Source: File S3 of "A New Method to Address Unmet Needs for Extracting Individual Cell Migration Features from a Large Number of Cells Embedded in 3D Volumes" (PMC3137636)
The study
The authors develop software that detects and follows single unlabelled cells in time-lapse 3D phase-contrast stacks, and apply it to human U373 glioblastoma cells embedded in collagen gels with different proportions of hyaluronic acid.

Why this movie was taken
It illustrates a tracked sequence from the gel with the most hyaluronic acid (condition p24h18: 24% collagen, 18% hyaluronic acid solution). There is no fluorescent marker. Each frame is a mean-intensity Z projection of a stack (60 slices, 8 µm apart, 10× objective), so cells at all depths are overlaid; bright spots are cells and blur or rings can be out-of-focus phase-contrast light. Coloured lines are computed trajectories; colours appear only to tell tracks apart, and the small black crosses are not explained. Single panel. The printed "time" is a frame number (0000 to 0323); stacks were taken every 4 min, about 21.5 h in all. The full field is about 1250 × 930 µm, 480 µm deep; no scale bar.

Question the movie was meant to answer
How do individual cells behave and move in this gel over about a day, and how do the computed tracks relate to them?

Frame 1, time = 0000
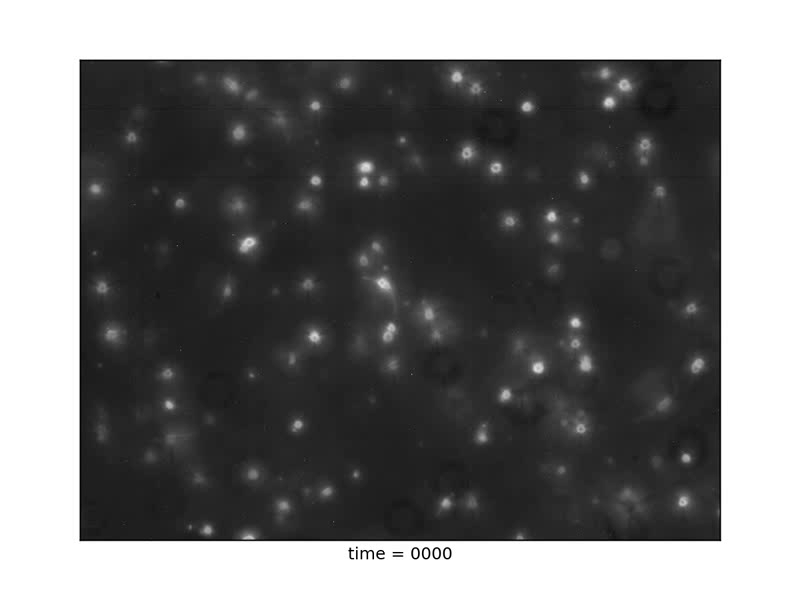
These are human glioblastoma cells living singly in a 3D mesh of collagen fibres mixed with hyaluronic acid, a hydrated polysaccharide abundant in brain matrix. From other work, glioma cells in such gels push out actin-driven processes, grip collagen through integrins and hyaluronic acid largely through CD44, then use actomyosin contraction to pull the body and stiff nucleus through the pores, sometimes with help from proteases. Hyaluronic acid can offer adhesion, but it also changes the mesh's pore size and mechanics, so it may help or hinder movement. The experiment asks how far and how persistently each cell moves in the most hyaluronic acid-rich gel.

At the start most cells are compact and rounded, scattered alone or in small groups, which suggests that few have yet built strong polarised adhesions. Some have short spikes radiating from the body, possibly early protrusions, although phase-contrast halo could contribute. One cell near the centre is already spread, with a long, curved process on one side and a shorter one on the other, so the matrix does permit elongation. Close neighbours may lie at different depths, since the stack is projected, and so need not touch or be dividing. No trajectories exist yet, so motility cannot be judged.

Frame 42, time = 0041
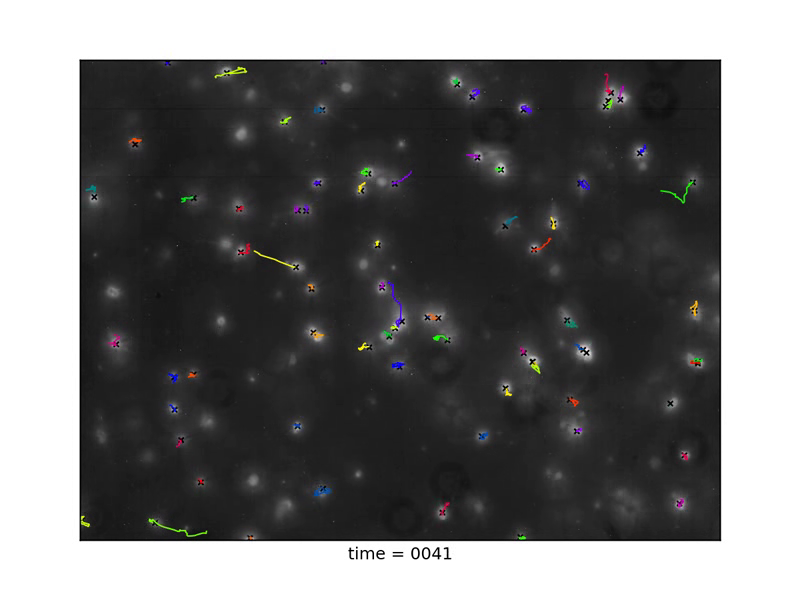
Over about 2.7 h the population splits into a motile minority and a mostly confined majority. Most tracked cells end within roughly 20 µm of where they began, probably probing the mesh without enough polarised traction to move the body through it, although movement in depth is hidden here.

A few cells travel about 80–100 µm. Near the centre, one leaves a stationary partner and follows the path of the curved process, covering about 85 µm in 40 min (about 2 µm/min), then stalls beside the cell group below. The "spread cell" I described earlier therefore probably included two cells, one of them already polarised along its future route. To its upper left, one member of a bright doublet first stretches a process toward the lower right, and only then does its body follow, at about 1.4 µm/min, while the other stays. In both cells the front is laid down before the body moves, consistent with protrusion followed by traction. Whether the doublet are daughters or neighbours is unclear.

Other movers pause, turn sharply or double back, so persistence is intermittent. Neighbours behaving so differently suggests that cell polarity or local matrix, rather than bulk gel composition alone, governs who moves.

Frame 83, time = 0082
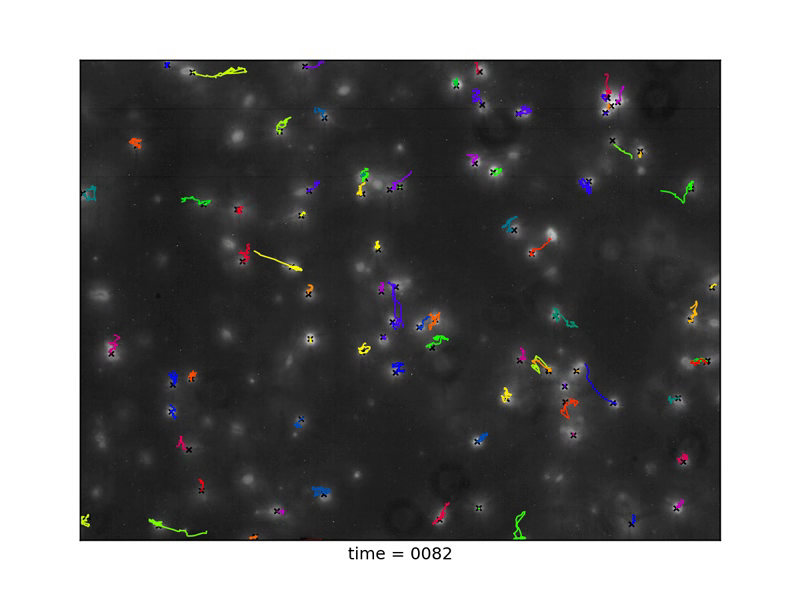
Motility is switching on and off within single cells, so "motile" and "confined" now look more like states than the fixed classes I implied earlier. The sprinter from the upper-left doublet has only shuffled near its stopping point. In contrast, a member of the bright cluster right of centre crept away, accelerated to about 2 µm/min, then stopped after roughly 90 µm. Such bursts probably reflect temporary polarity and traction, ending when a protrusion loses grip or meets tight pores.

Near the centre, a cell retraces the earlier path to the stationary partner at about 1.4 µm/min while another remains below. Reuse suggests aligned fibres or an opened channel, though crowding makes it uncertain which cell returned.

At upper right, a track gives way to two adjacent ones that then separate, which could be division or neighbours being resolved. A cell right of centre brightens, perhaps rounding for mitosis, and loses its track, so a lost track need not mean a lost cell.

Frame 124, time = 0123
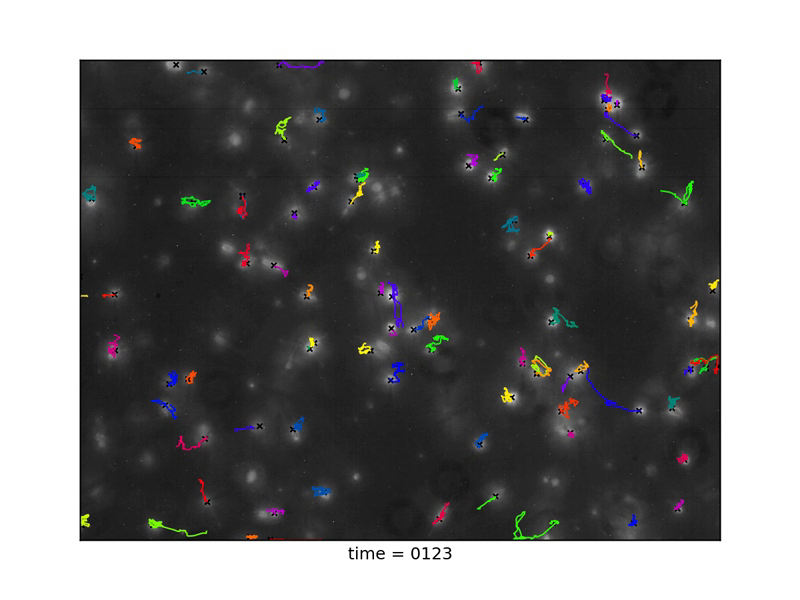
The gel still permits movement, but cells use it in bursts and do not keep one direction. The largest new run is at upper right, where a member of a long-confined bright cluster breaks away and travels about 75 µm toward the lower right, most of it in the last hour and peaking near 1.4 µm/min. The cell that left the cluster right of centre slips back a little, then resumes on nearly its old heading and ends about 50 µm further on, so its earlier stop was a pause. It may have kept its polarity or still be following aligned matrix. The upper-left sprinter instead rounds up and brightens, then elongates and creeps back about 40 µm along its outward route, probably rebuilding its front at the old rear. Its track is replaced midway, so no single trajectory records the reversal.

Above centre, a cell extends a process toward the lower left and its body shifts about 25 µm the same way, consistent with protrusion followed by traction.

Near the top, a cell brightens into an oval and is briefly marked as two, then one: possibly mitotic rounding, though no separated daughters are resolved. The earlier bright cell right of centre is tracked again in place without a clear pair, weakening my mitosis suggestion.

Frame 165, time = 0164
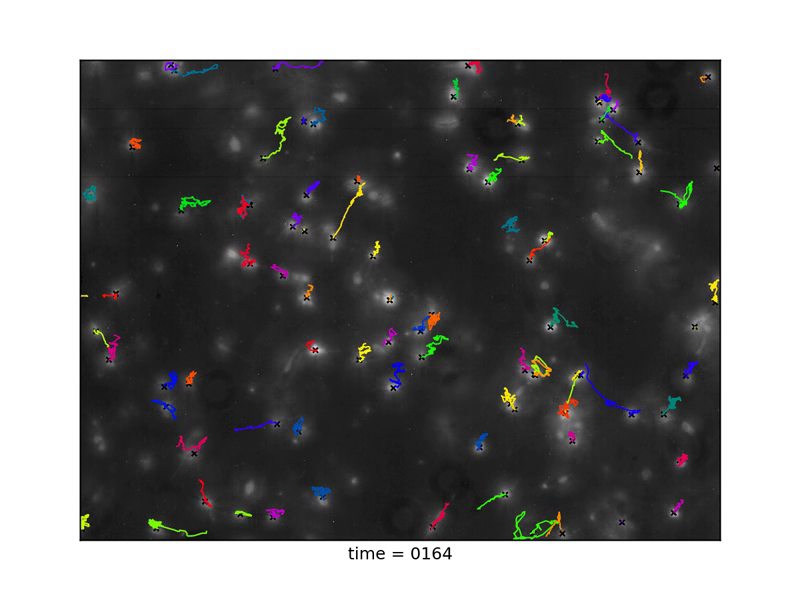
Protrusion does not always lead to movement. Above centre, the cell that had reached toward the lower left now follows that process for about 75 µm, without a reversal, at roughly 0.5 µm/min. This supports the protrusion-then-traction reading: its front has probably stayed polarised and gripped the matrix. In contrast, a bright cell left of centre holds a long, curved process while its body barely moves, and the upper-right cell that had left its cluster stalls while a thin process grows toward the right edge. Their adhesions may slip, or their nuclei may not pass the pores.

At upper right, a long-confined cell leaves late, at about 1.2 µm/min. It is marked as two, but the rear mark follows the front one along the same path and nearly catches it after about 70 µm, so both probably describe one stretched cell whose rear retracts after its front advances. Both tracks then end in elongated, diffuse signal.

Right of centre, a track runs about 70 µm down into the neighbouring group, but it includes one abrupt 25 µm step, so it may have picked up a neighbour there. The former cluster runner stalls again.

The central shuttling track also ends, replaced by a mark on one bright cell, so the displayed paths understate how far cells have travelled.

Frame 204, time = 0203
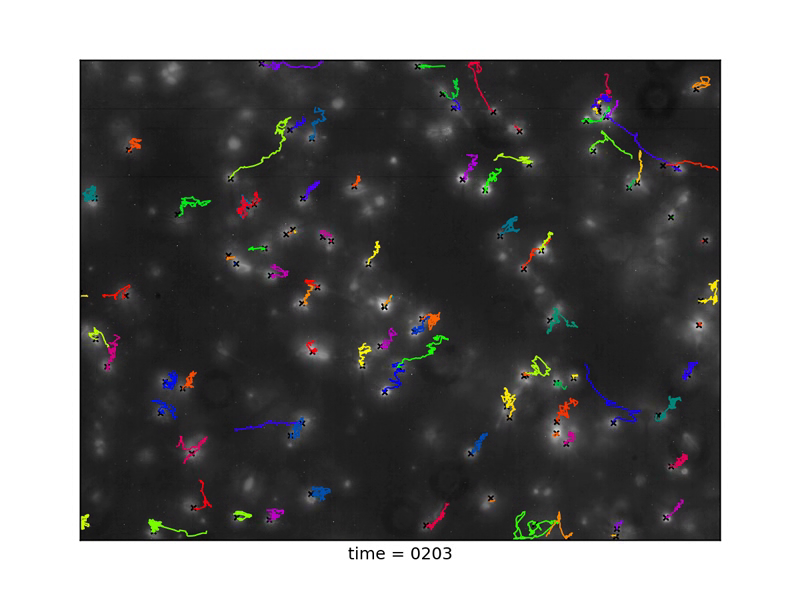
Cells are moving in opposing directions through the same region, which argues against one shared attractant gradient and fits cell-by-cell polarity, perhaps channelled by local fibres. At upper right, the stalled cell that had been extending a process follows it about 100 µm toward the right edge, while another comes in from that edge and travels about 105 µm the opposite way. They meet, and the incomer's track carries on past while the other halts and edges back. They may have passed at different depths, or the tracker may have swapped their identities.

Near the top, a long-confined cell begins a downward run late, at about 1.2 µm/min, so hours of local probing do not rule out migration. At upper left, another keeps its heading for roughly 75 µm at a steadier 0.5 µm/min, again with a process ahead of its body.

Other runs fade. The cell above centre that followed its own process barely advances, then loses its track and is marked anew. The former cluster runner turns back about 40 µm. Part of that may be passive, because many central and right-hand cells now share a shift of about 10–15 µm toward the lower left, probably gel deformation or stage drift.

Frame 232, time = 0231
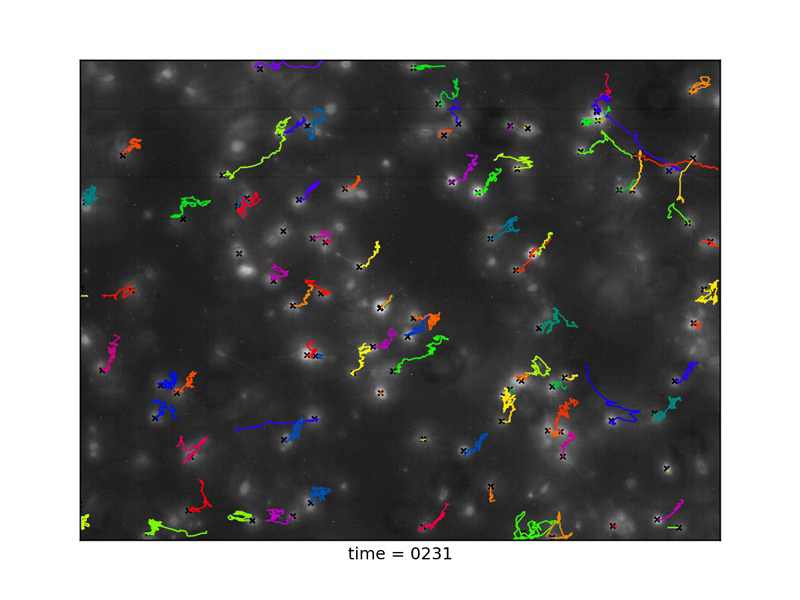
Most cells stay confined: many neighbours, especially across the centre and right, shift the same 10–20 µm toward the left. Such a shared displacement is probably gel or stage drift, or slow gel deformation, so slow leftward creeping is at least partly passive.

Active runs stand out against it. At upper right, the incomer's track continues about 55 µm on its old heading while the other cell stays near the meeting point, which favours passing, though an identity swap remains possible. Below them, two bright bodies close up into one stretched signal, then separate in opposite directions; division or overlapping neighbours could explain the pair. The upper one first sends a long, thin process upward past the meeting point. Its body then follows that line for about 85 µm in about 35 min, above 2 µm/min. This is another case of the front reaching ahead before the body is pulled through, here in a fast burst.

Near the top, the late runner gains about 45 µm, then slows beside a neighbour; both tracks are lost and marked anew, so identities there are uncertain. The bright cell left of centre now holds two marks about 17 µm apart, possibly daughters, but they have not separated further.

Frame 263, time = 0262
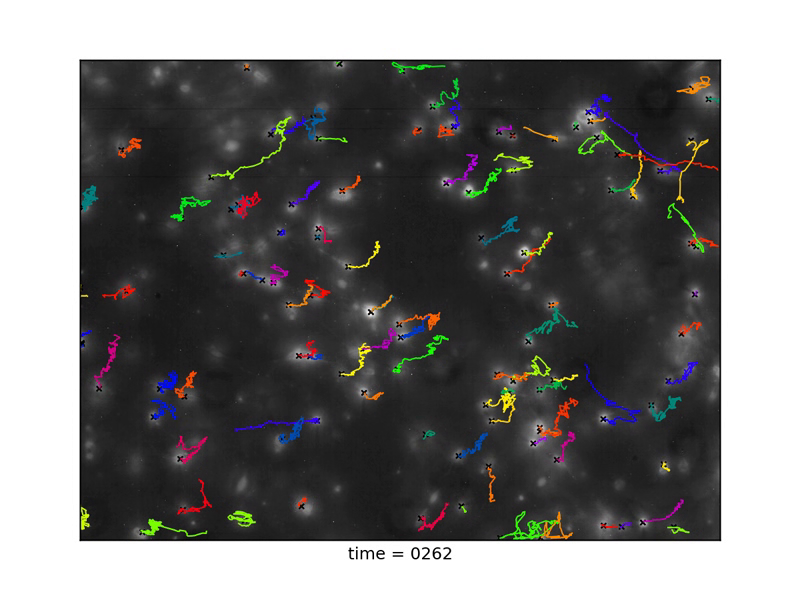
Migration is still a matter of short, independently timed bursts. Near the top, one of two bright neighbours runs about 65 µm to the right, peaking near 1.5 µm/min, then stalls for the rest of the interval while the other stays put. It moves against the leftward shift of about 15–20 µm still shared by many central cells, so passive drift cannot carry it. At upper left, a newly tracked cell moves about 50 µm to the left, more than its neighbours' shift, so part of this is probably active. The older upper-left runner gains no more than that shift, so its active run has probably ended.

At the right, the two cells that had separated keep diverging, to about 200 µm apart; whether they are sisters remains unknown. The upper one climbs, then turns back. The lower one travels about 60 µm to meet a cell moving in from the right edge, slightly overshoots, and backs up beside it. Contact could have triggered that reversal, but projection cannot show whether they touched.

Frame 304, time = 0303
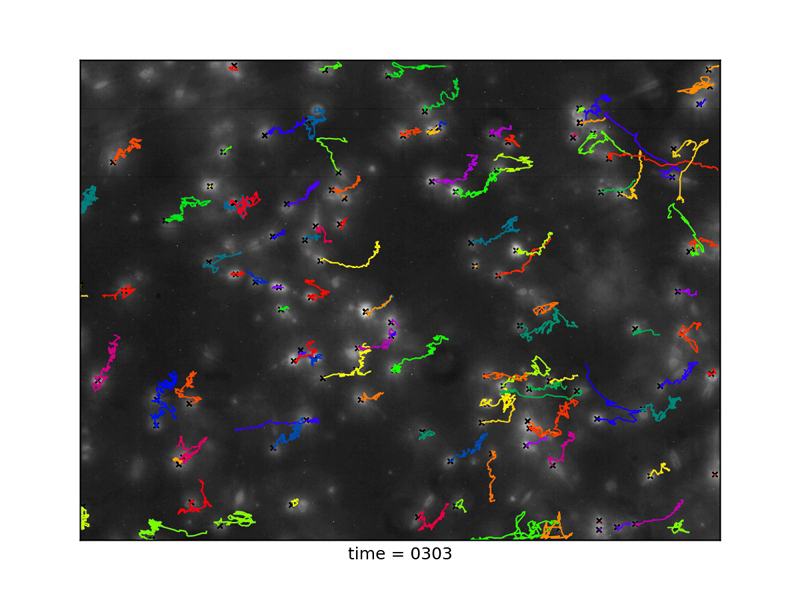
Most cells remain confined, riding a shared leftward shift of roughly 10–25 µm, while a few still migrate, so the gel supports movement after about 20 h. The longest run starts early in the crowded group at lower right: a cell reaches to the right and travels about 130 µm that way in about 1.5 h (roughly 1.5 µm/min), then stalls. Its diffuse body moves with the track, step by step and against the shared shift, so it is a real cell pulling itself along, not a link between neighbours. Cells can therefore still start fast, nearly straight runs late in the day.

At upper left, the cell that had moved left barely shifts at first while a thin process extends toward the lower right. Its body then follows for about 65–75 µm in two steps with a pause between, fastest above 1 µm/min. This fits a new front forming on another side, then gripping and pulling intermittently.

Left of centre, another cell keeps its heading for about 50 µm at a steadier 0.3 µm/min, more than its neighbours' drift, so part of this is probably active.

The upper-left runner's track is finally replaced by a mark nearby, consistent with its run having ended. The recent rightward runner near the top loses its track early, so its fate is unknown.

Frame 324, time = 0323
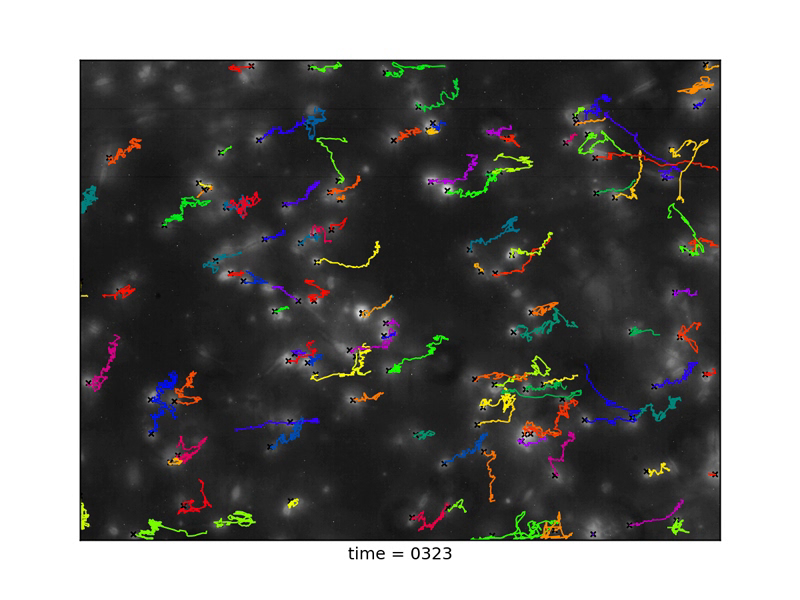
The gel still permits active, locally directed movement at the end of the record, although most cells remain confined and share a leftward shift of about 5–10 µm. Left of centre, a previously confined cell creeps about 45 µm toward the lower right at roughly 0.6 µm/min, ending beside a neighbour. It moves against the shared shift, so it must be pulling on the matrix itself. The upper-left cell that had turned toward the lower right gains only about 17 µm early, then stalls close to another cell. Contact may have halted it, but projection hides depth. The long runner at lower right backs up about 25 µm, only part of which the shared shift explains.

At lower left, a cell doubles back about 30 µm along its straight path, more than drift explains, again suggesting aligned fibres or an opened channel. At upper left, one marked cell becomes two marks about 17 µm apart, possibly daughters or neighbours newly resolved.

Across the day, intermittent bursts and reversals fit polarity that is repeatedly lost and rebuilt. Broken tracks and hidden depth make the drawn paths imperfect records of individual migration.

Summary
Single glioblastoma cells migrated through the gel in short, independently timed bursts while most neighbours stayed confined. From other work, such cells protrude with actin, grip through integrins and CD44 (CD44 silencing makes glioma cells rounder and slower, PMC3281850), and pull the body forward by actomyosin contraction; none of these molecules is visible here. At 0 h most cells were compact and rounded. By 2.7 h a minority had moved 80–100 µm at about 1.4–2 µm/min. Between 5.5 and 10.9 h, cells paused, resumed, or reversed, and one followed its own process for about 75 µm. Several other runs, early and late, also began with a process along the future route, consistent with protrusion followed by traction. At 13.5 h cells crossed the same region in opposite directions, arguing against one shared cue. From about 11 h many cells also shared a shift, first to the lower left and then leftward, probably gel deformation or stage movement. Some still moved against it, including a run of about 130 µm at lower right after 17.5 h. Polarity was probably lost and rebuilt repeatedly, with local matrix shaping paths.

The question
The movie answers this partly. It clearly shows varied behaviour: confined jitter, directed runs, pauses and reversals (frames 0041, 0082, 0123 and 0203), with active movement continuing at 0323. In each interval, most tracked cells that could be followed ended less than 20 µm from where they began. Many tracks follow visible cells, but they record migration incompletely. Some visible cells have no track, tracks break and restart (0123, 0164), one stretched cell can carry two marks (0164), and close or crossing cells may exchange identities (0203, 0231). The shared shift after about 0160 adds passive displacement to the paths, and projection hides movement in depth. Division remains unproven. With one gel condition, the movie cannot show what hyaluronic acid itself does to motility.

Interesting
First, cells reused paths: near the centre at 0082, upper left at 0123 and lower left at 0323. Aligned fibres or opened channels could guide them. I am moderately sure of the retracing, less of the cause. Reflectance imaging of collagen, with and without protease inhibitors, would test it.

Second, the late shared shift is uneven: over the last 8 h it totals about 30 µm near the left edge but 45–55 µm at the centre and right. Uniform stage drift alone would not give that difference, so the gel may be deforming, possibly because cells contract it together. I am moderately sure of the unevenness, but my confidence in the cause is low, since active migration and stage drift also contribute. Embedded beads would map deformation, and myosin inhibition should reduce it if cells cause it.

Third, several runs ended or reversed beside another cell (0041, 0262, 0323), perhaps through contact inhibition or adhesion. Confidence is low, because crowding makes chance encounters likely and depth is hidden. Labelled membranes in full 3D, compared with randomised encounters, would show whether contact precedes stopping; blocking cadherins could then test adhesion.

